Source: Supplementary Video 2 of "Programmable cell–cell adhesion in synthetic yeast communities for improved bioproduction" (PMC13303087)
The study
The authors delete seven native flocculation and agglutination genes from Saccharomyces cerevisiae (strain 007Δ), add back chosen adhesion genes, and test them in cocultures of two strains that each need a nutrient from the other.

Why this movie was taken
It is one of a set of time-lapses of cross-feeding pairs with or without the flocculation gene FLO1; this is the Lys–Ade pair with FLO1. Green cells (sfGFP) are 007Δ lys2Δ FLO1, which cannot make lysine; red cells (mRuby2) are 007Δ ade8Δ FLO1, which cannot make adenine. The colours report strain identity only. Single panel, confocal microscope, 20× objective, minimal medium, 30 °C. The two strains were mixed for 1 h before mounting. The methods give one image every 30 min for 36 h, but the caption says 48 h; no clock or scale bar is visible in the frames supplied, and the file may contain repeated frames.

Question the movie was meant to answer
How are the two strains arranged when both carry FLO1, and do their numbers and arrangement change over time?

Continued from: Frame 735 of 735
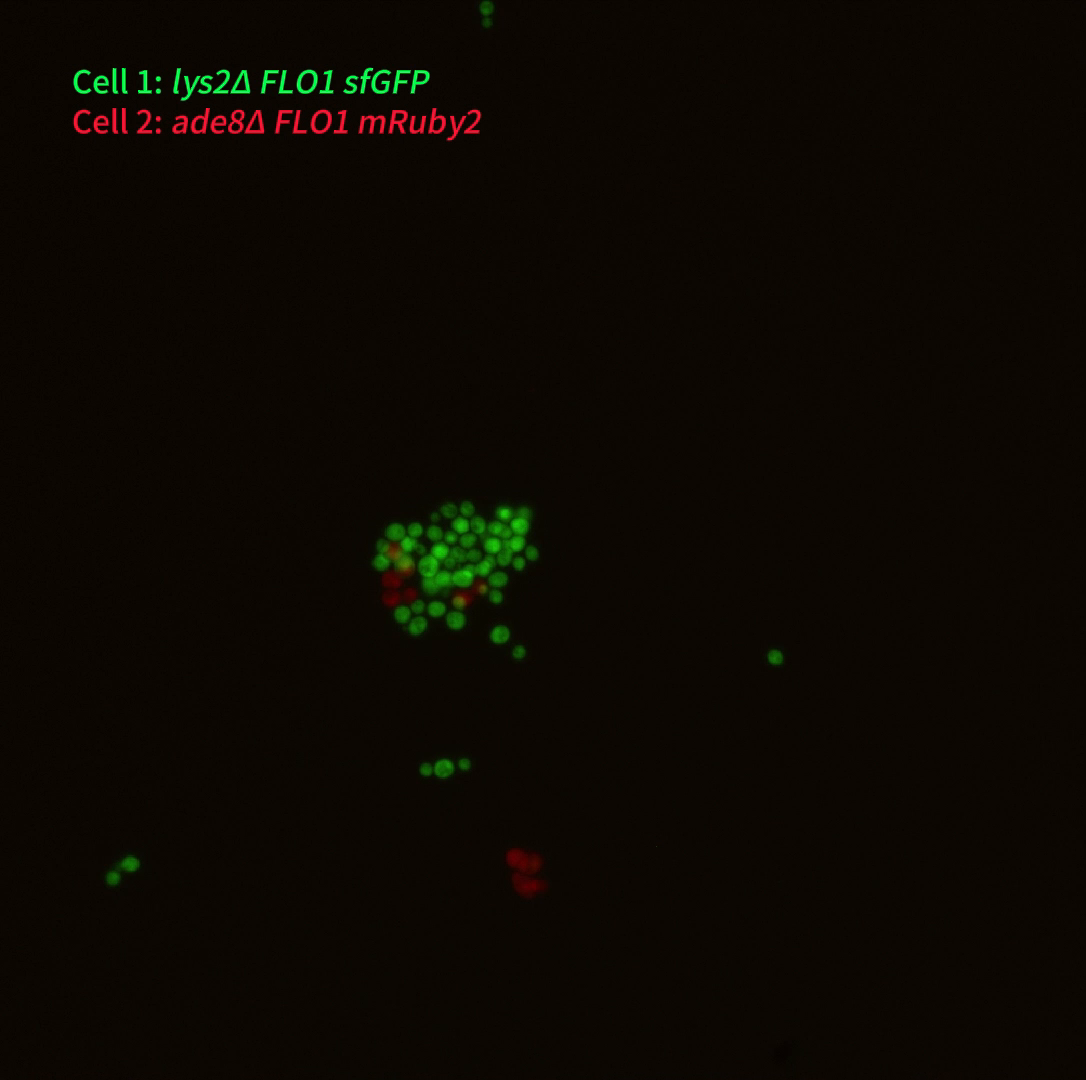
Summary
Two yeast strains depend on each other's nutrients. lys2Δ cells should supply a purine, ade8Δ cells lysine, while Flo1, a wall lectin that binds mannans, should glue them together. Times below assume 48 h spread over one pass of about 112 images, before the replay at frame 723.

At 0 h about 50 lys2Δ cells and a handful of ade8Δ cells shared one floc, with a separate ade8Δ clump nearby. By about 7 h (frame 111) the ade8Δ patch was spreading; lys2Δ cells had budded a little, probably on reserves, but four left the floc's lower rim. From about 7 to 20 h (frame 297) the ade8Δ area doubled roughly every 6 h, forming a single-strain patch and loose outlying groups, and lys2Δ cells began relocating. From about 24 to 35 h ade8Δ cells surrounded the lys2Δ satellites while the floc shed cells. Over the last 10 h ade8Δ expansion slowed to a doubling time near 30 h, and two isolated lys2Δ cells lost their sfGFP in place, probably dying. Purine supply probably supported ade8Δ growth, while lysine return was inadequate.

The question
The strains begin in one mixed but uneven floc (frame 1) and become largely segregated. The ade8Δ patch and loose groups (frame 297) later surround lys2Δ satellites and border the main lys2Δ body, with few overlaps (frames 509, 651). ade8Δ cells rise from about a dozen to probably two to three hundred, through growth plus some arrivals; lys2Δ floc cells fall to roughly 30–40. FLO1 therefore did not keep this floc intact and mixed. In the matching pair without FLO1 (Supplementary Video 1), lys2Δ cells also fail to expand and ade8Δ area grows about fourfold, so one-sided growth does not require FLO1. Starting numbers differ, so the sizes of the gains cannot be compared directly. Each movie is one field and one focal plane. Frame 735 is replay, not recovery.

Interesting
1. One lys2Δ cell at the lower floc enlarges by roughly 30% in diameter from about 23 to 29 h without dividing, and dims. In other work, lysine-limited lys2Δ cells uncouple growth from division and die [PMC7470746], and lys2Δ cells engineered to overproduce purines release hypoxanthine while lysine-starved [PMC6402699]. Whether these unengineered cells do so is a guess. Z-stacks, vacuole and viability dyes, lysine add-back and medium purine measurements would test it.

2. ade8Δ cells roam, often as doublets, while many lys2Δ cells stay put. The same contrast appears without FLO1 (Video 1), so stillness is not evidence of Flo1 bonds and may be sticking to glass. With FLO1 but no auxotrophy (Video 8), the sfGFP strain forms compact flocs and the mRuby2 strain a looser layer, so unequal Flo1 display or strain background is possible. Test by staining surface Flo1, swapping fluorophores, coating the glass and removing calcium.

3. ade8Δ cells grow away from the floc, yet lys2Δ cells close to them do not recover. Purine may diffuse far while lysine stays inside cells: in other work yeast barely release lysine [PMC7619428], and an adenine–lysine pair co-grew once feedback control was removed [PMC4695387]. Confidence is moderate for the pattern, low for the mechanism. A lysine-overproducing ade8Δ strain, varied starting ratios and faster imaging would test it.

